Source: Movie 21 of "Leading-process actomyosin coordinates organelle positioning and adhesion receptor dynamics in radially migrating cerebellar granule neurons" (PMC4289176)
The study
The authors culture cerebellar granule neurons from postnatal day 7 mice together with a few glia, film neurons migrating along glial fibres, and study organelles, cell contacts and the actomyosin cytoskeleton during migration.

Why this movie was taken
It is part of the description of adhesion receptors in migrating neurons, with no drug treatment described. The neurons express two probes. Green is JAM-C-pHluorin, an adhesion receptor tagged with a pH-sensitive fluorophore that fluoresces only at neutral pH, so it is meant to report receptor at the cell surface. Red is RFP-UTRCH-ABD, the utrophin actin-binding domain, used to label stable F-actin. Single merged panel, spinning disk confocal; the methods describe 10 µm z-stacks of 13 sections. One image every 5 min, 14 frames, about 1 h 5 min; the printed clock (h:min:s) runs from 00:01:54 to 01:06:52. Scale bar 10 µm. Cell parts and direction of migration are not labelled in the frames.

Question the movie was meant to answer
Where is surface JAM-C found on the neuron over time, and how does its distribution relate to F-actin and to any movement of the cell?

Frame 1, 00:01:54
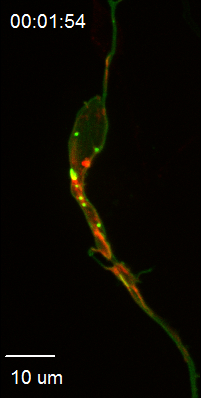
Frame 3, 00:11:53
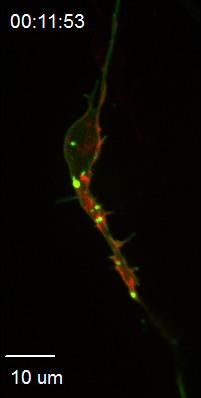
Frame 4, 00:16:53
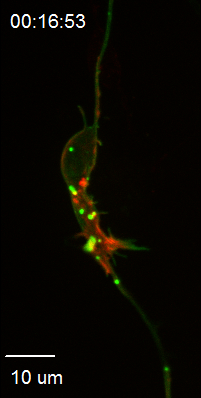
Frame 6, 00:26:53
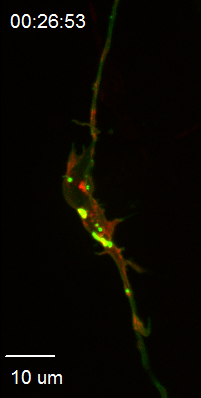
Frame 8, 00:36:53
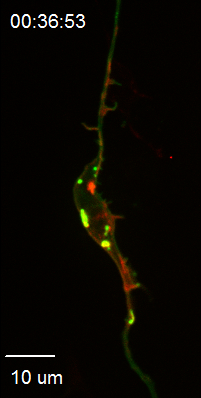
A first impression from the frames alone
A compact UTRCH-ABD clump stays nearly still while the whole soma slides past it, then starts to be dragged forward. Seen: the clump starts near the front of the soma, lies in its rear half by frame 8 and at its rear junction by frame 9. It shifts only about 3 µm from frame 2 to frame 11 while the widest part of the soma advances far more. From frame 12 it moves forward again behind the soma. In frame 11 it bulges from the side of the trailing process and looks granular. Established: two-stroke models place the contractile actin ahead of the soma and do not predict a long-lived actin body that the soma overtakes. Inference: it could be a substrate-coupled actin node that holds during the step and then yields, or a probe aggregate or an actin-coated compartment left behind by the moving cytoplasm. The change from stationary to dragged suggests that a tether gave way or that the trailing process was pulled in around it.

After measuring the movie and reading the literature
Moving neuron's body passes a bright actin-probe clump
In one young cerebellar neuron (1 of 5 neurons viewed), a 2-micrometre clump of actin-probe signal barely moved while the cell body slid past it, and was later drawn forward; whether it is actin, and whether anything anchors it, was not tested.

What could not be tested comes first. Whether the clump is actin, whether it turns over, whether it is inside or on the cell, and whether anything anchors it all need data this flattened, two-colour movie lacks. The motion is seen; cause and mechanism are not.

A migrating granule neuron moves its cell body in steps, with contractile actin usually described in front of the nucleus. Here one compact, bright spot of the utrophin actin probe is overtaken by the cell body: one event in one cell. It can be followed in all 14 frames, though merged with its surroundings at frame 2. It starts at the front neck of the soma, lies in its rear part by frame 8 and behind it from frame 9. From frame 3 to 11 it shifts 2.7 µm, while the rear of the soma advances about 19 µm and its mid-point about 16 µm. Not everything is left behind: a JAM-C plaque beside it moves 8 µm in the same interval. Background jitter of 1-2 µm means "nearly still" is fair but "fixed to the substrate" is not shown. From frame 11 to 13 it moves forward, about 3 µm after a rough drift correction. The JAM-C spot just above moves similarly, so the base of the process seems to be drawn in with the clump on it. A broken tether is not needed.

The clump's green signal is only slightly raised, so it is not a bright adhesion plaque. Late on it is a knob on the side of the trailing process, favouring a membrane-associated patch. Against that, at frames 5-8 it lies inside the soma outline.

The main rival is a red-protein aggregate or lysosomal body, since the clump is compact, long-lived and partly saturated, and aggregates are known for mCherry in neurons. Other movies do not settle it. The front-to-rear passage recurs in 0 of 4 other neurons. In 1 of 4 (Lifeact) a probe-rich knob is left behind the soma, but it started at the rear and the probe is also RFP-tagged. In Movie 25 a knob is already behind the soma. TFP and EGFP versions of the utrophin probe show none, which if anything favours the rival.

The source paper reports the soma sliding past adhesions and displays this clump in Figure 8A without discussing it in the passages I read. What remains is one further object, labelled by an actin probe, that a soma passes.

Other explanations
1. RFP-probe aggregate or red-only lysosomal body stranded behind the nucleus, about 35%. For: compact, very bright, long-lived, red-dominant; no overtaken body in the TFP or EGFP versions of the probe (2 of 2). RFP aggregation and lysosomal accumulation are known for mCherry in neurons; the exact RFP here is not known to me. Against: it changes shape, and green signal overlies it at f11-f14. The Lifeact-rich knob is only weak evidence against, as that probe is RFP-tagged too.
2. Actin-coated internal compartment squeezed behind the nucleus, about 15%. For: inside the outline at f5-f8. Against: no ring or lumen resolved.
3. Debris or a piece of another cell stuck to the neuron or fibre, about 10%. For: it bulges to the side at f11. Against: it moves with the process at f11-f13 and has green signal like the neuron's own.
4. Stage drift. Cannot explain the passage, since soma and clump share each frame; it does account for part of the f11-f13 displacement.

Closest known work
Nearest, PMC4289176 (source, opened): same cell; the soma slides past adhesion plaques that collect in the trailing process. Left as new: one UTRCH-dominant body, not a bright JAM-C plaque, overtaken by the soma (n = 1), moving less than the neighbouring plaque.
PMC5331215 (opened, passages): granule neurons, drebrin and F-actin cycling between soma and proximal leading process, no significant drebrin fluctuation in the trailing process; no stationary actin body in the passages read.
PMC3062553 (opened, passages): migrating SVZ neurons, adhesion proteins at the dilation, shifted to the rear when dynamin is inhibited; not an actin body.
PMC9278655 (opened, passages): red protein aggregates in neurons; bears on the artefact rival.
PMC7490296, PMC4245908: seen in searches only, not opened.

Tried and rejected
Background phase correlation for drift gave inconsistent shifts, and automatic peak picking of off-cell spots jumped between objects; I used the spots and the red neurite by eye with the peak lists. The substrate-anchoring claim was dropped: drift is 1-2 µm and the substrate is unlabelled. In Movie 27 the automatic knob track also jitters by several pixels and fades. Movie 22 was too coarse. Searches for an actin body overtaken by the soma found none; they match titles and abstracts only.

